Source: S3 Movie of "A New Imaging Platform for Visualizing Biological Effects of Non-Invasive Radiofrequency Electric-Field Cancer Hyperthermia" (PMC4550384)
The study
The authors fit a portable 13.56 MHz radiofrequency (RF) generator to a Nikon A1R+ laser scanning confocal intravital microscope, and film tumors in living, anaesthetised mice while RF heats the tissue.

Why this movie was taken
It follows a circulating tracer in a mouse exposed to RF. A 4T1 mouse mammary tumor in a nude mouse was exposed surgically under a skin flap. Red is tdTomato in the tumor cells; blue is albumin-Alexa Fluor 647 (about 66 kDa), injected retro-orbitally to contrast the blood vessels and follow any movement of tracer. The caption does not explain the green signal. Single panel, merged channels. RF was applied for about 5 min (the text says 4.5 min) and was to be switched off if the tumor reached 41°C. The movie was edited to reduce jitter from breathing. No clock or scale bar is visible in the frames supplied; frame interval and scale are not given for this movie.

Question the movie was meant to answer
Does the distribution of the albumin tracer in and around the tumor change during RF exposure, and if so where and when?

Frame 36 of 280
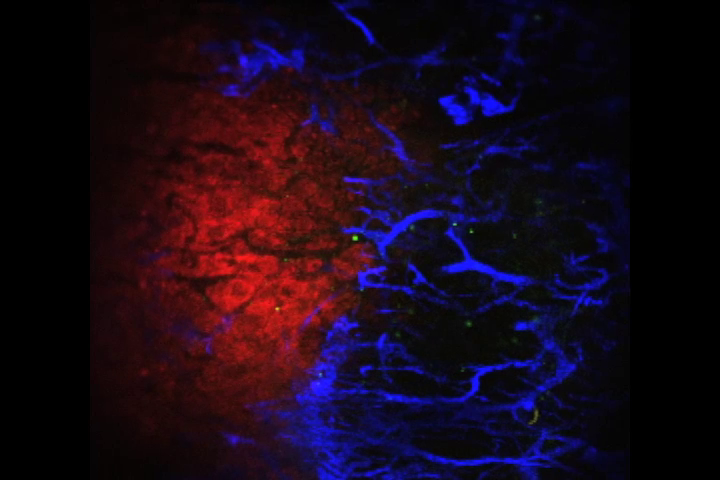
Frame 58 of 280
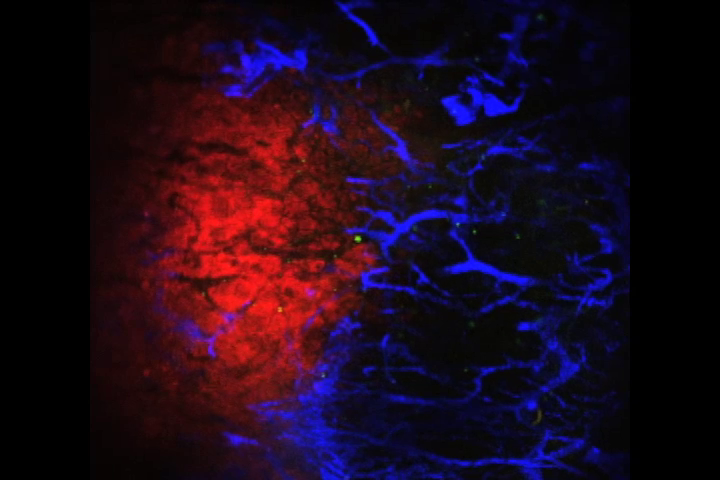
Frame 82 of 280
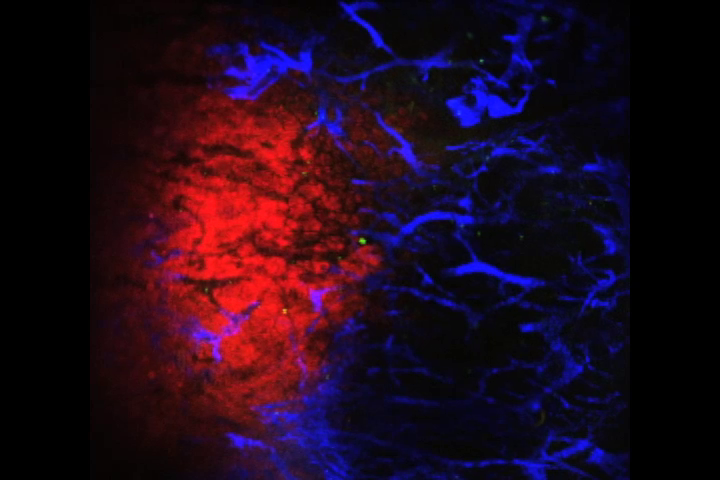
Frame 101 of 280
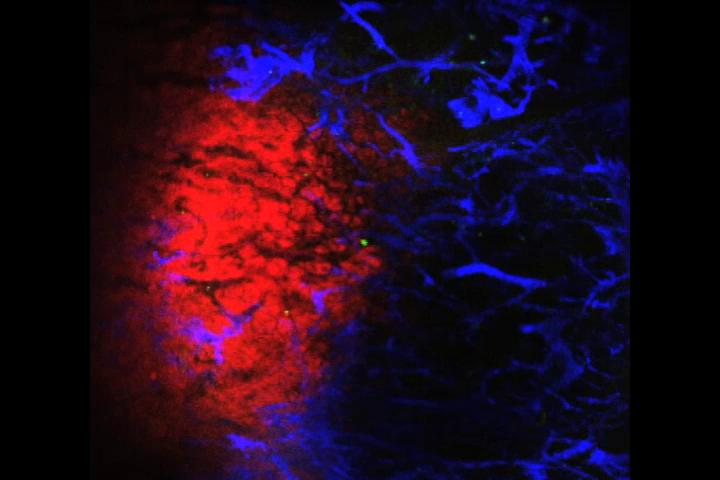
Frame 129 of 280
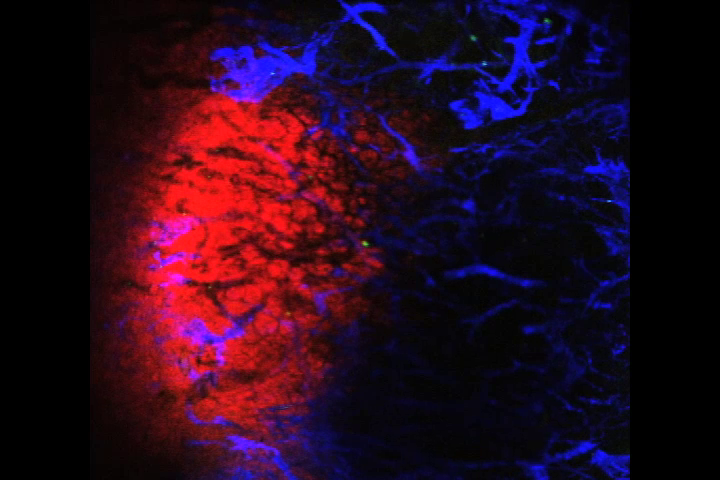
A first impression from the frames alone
A dark cleft gains albumin although the surrounding cancer cells return to their early pattern. In frames 16-40 the cleft's arms are almost empty of albumin and a ring-shaped cell lies beside them. In frames 264-272 that cell outline is visible again, yet both arms carry albumin, even though tdTomato is dimmer than before. Pure refocusing predicts the same albumin at the same plane, so this is the best evidence for new filling of a vessel or perivascular path. A small residual depth mismatch, slow tracer arrival, intermittent tumor flow and RF-driven dilation remain open.

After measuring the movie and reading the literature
An empty tumor cleft fills with blood tracer
In one heated mouse tumor, when the drifting view returned to the same cancer cells, a dark gap beside them that had held almost no albumin tracer now held it in at least 3 of the 5 segments measured, but the movie cannot show that heating was the cause.

The cause of filling cannot be tested here: there is no z-stack, no post-injection baseline before RF and no sham-RF movie. What can be tested is whether albumin changed at a fixed plane, because the view drifts through the tumor and comes back.

I registered every frame on tdTomato alone around the ring-shaped cell. Return frames 268-276 best match outward frames 37-44, with correlations of 0.95-0.96. At plane 38 all 5 of 5 arm segments of the one cleft are brighter on return: left lower 19 to 90, left upper 17 to 39, right lower 29 to 83, right tip 24 to 96, junction 83 to 145. Across the left arm, blue is flat before and peaks in the red-dark gap afterwards. The blue-only export of the same recording agrees, so red bleed-through is not the cause.

Depth error is the main rival. Allowing every outward frame within 0.02 of the best correlation, 3 of 5 segments still exceed the outward maximum (left lower 120 against 52 in frame 270). The right tip and junction nearly do not, and the junction falls below it in frame 274. A cut at frame 140/141 also changes all channels, with blue up to about 1.5-fold in places. The three segments remain above the outward limit after that allowance, left upper only just. The nucleus is as clear late as early, which argues against a thicker section. Against a perfect match, red is about half as bright on return and the cell has moved about 30 pixels. The unchanged horizontal arm and cell body lie near background and are weak controls.

Elsewhere in the tumor, 10-12 of 27 overlapping patches more than doubled and 10-13 did not change, without gain or depth allowance. This is supporting evidence only, and I do not extend the claim beyond the one cleft.

The confined, branched signal suggests a vessel or perivascular path rather than broad leak; that is inference. RF, time since injection, intermittent flow and tissue shift all change together in one mouse. The paper's no-RF mouse showed no entry in 30 minutes, but it is another animal without a depth check.

The paper already claims RF-enhanced albumin entry from this recording, using a figure that mixes planes. The nearest paper opened, PMC4927593, reports irregular vessels filling under RF and acknowledges thermal movement of the optical section. What remains new is modest: a same-plane check, in three segments of one cleft, that supports real albumin entry.

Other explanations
(a) Residual depth mismatch. For: albumin is already present at planes 50-100 outward, red is about half as bright on return, match is 0.95-0.96 not perfect, and it nearly explains 2 of 5 segments. Against: 3 of 5 segments exceed the tolerance. About 0.12 as the whole effect.
(b) Gain or splice change at 140/141. For: real, in all channels. Against: local factor about 1.0-1.4 cannot give 19->90. About 0.03.
(c) Thicker optical section late. Against: nucleus contrast not reduced. About 0.02.
Causes if filling is real (rough shares, none tested): (d) RF-driven flow or dilation about 0.45. For: the paper's no-RF mouse showed no entry in 30 min (Fig 7E) and later RF work shows irregular vessels filling. Against: one mouse, RF and time rise together; gap shape in red did not clearly widen. (e) Slow arrival or intermittent tumor flow about 0.35. (f) Release of compression as tissue shifts about 0.2.
Compartment: extravasation into an interstitial cleft, the authors' general reading, about 0.25; signal stays confined to the gap.

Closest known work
Nearest: PMC4927593 (passages read). Same RF-microscopy approach, 4T1 tumor and Alexa 647 albumin; albumin and quantum dots perfuse and spread more in irregular vessels during RF, and the authors say thermal expansion moved and warped the optical section so that refocusing could not be exact. Differs: higher temperature (about 45 C) and no comparison of a gap at a red-matched plane.
PMC4550384 (opened): same recording and same broad claim; no same-plane test.
PMC5347121 (passages read): 30-40% more albumin dye in 4T1 tumors 24 h after RF, bulk measurement.
PMC3928046 (passages read): mild laser hyperthermia increased tumor perfusion with time in other breast tumors.
PMC8534089: seen in search only.
What is left as new: only the same-plane demonstration in one cleft.

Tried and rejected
- Three visits to planes 111-130 looked like a steady rise, but most of it coincides with the 140/141 cut; rejected.
- Tumor-wide patch test: 12 of 27 (frame 264) and 10 of 27 (frame 268) patches more than doubled, none halved, and 10 and 13 of 27 stayed within 0.67-1.5. Patches overlap, have no gain correction or depth tolerance, and their best outward frames differ (36-68), so the field tilted. The 0 of 68 control spans only about 15-32 frames. A post-cut comparison (250 vs 150-220) also gave 10 of 63 doubled. At a looser match (NCC 0.87) one patch fell from 35 to 18. Kept as supporting only.
- First nucleus ROI was misplaced at a box corner and redone.
- Right-arm width over time dropped because the profile crossed neighbouring structure.
- Dilation of the cleft not established.
- Frame timing (about 1 per second) read by eye from Fig 7F; not used as proof.

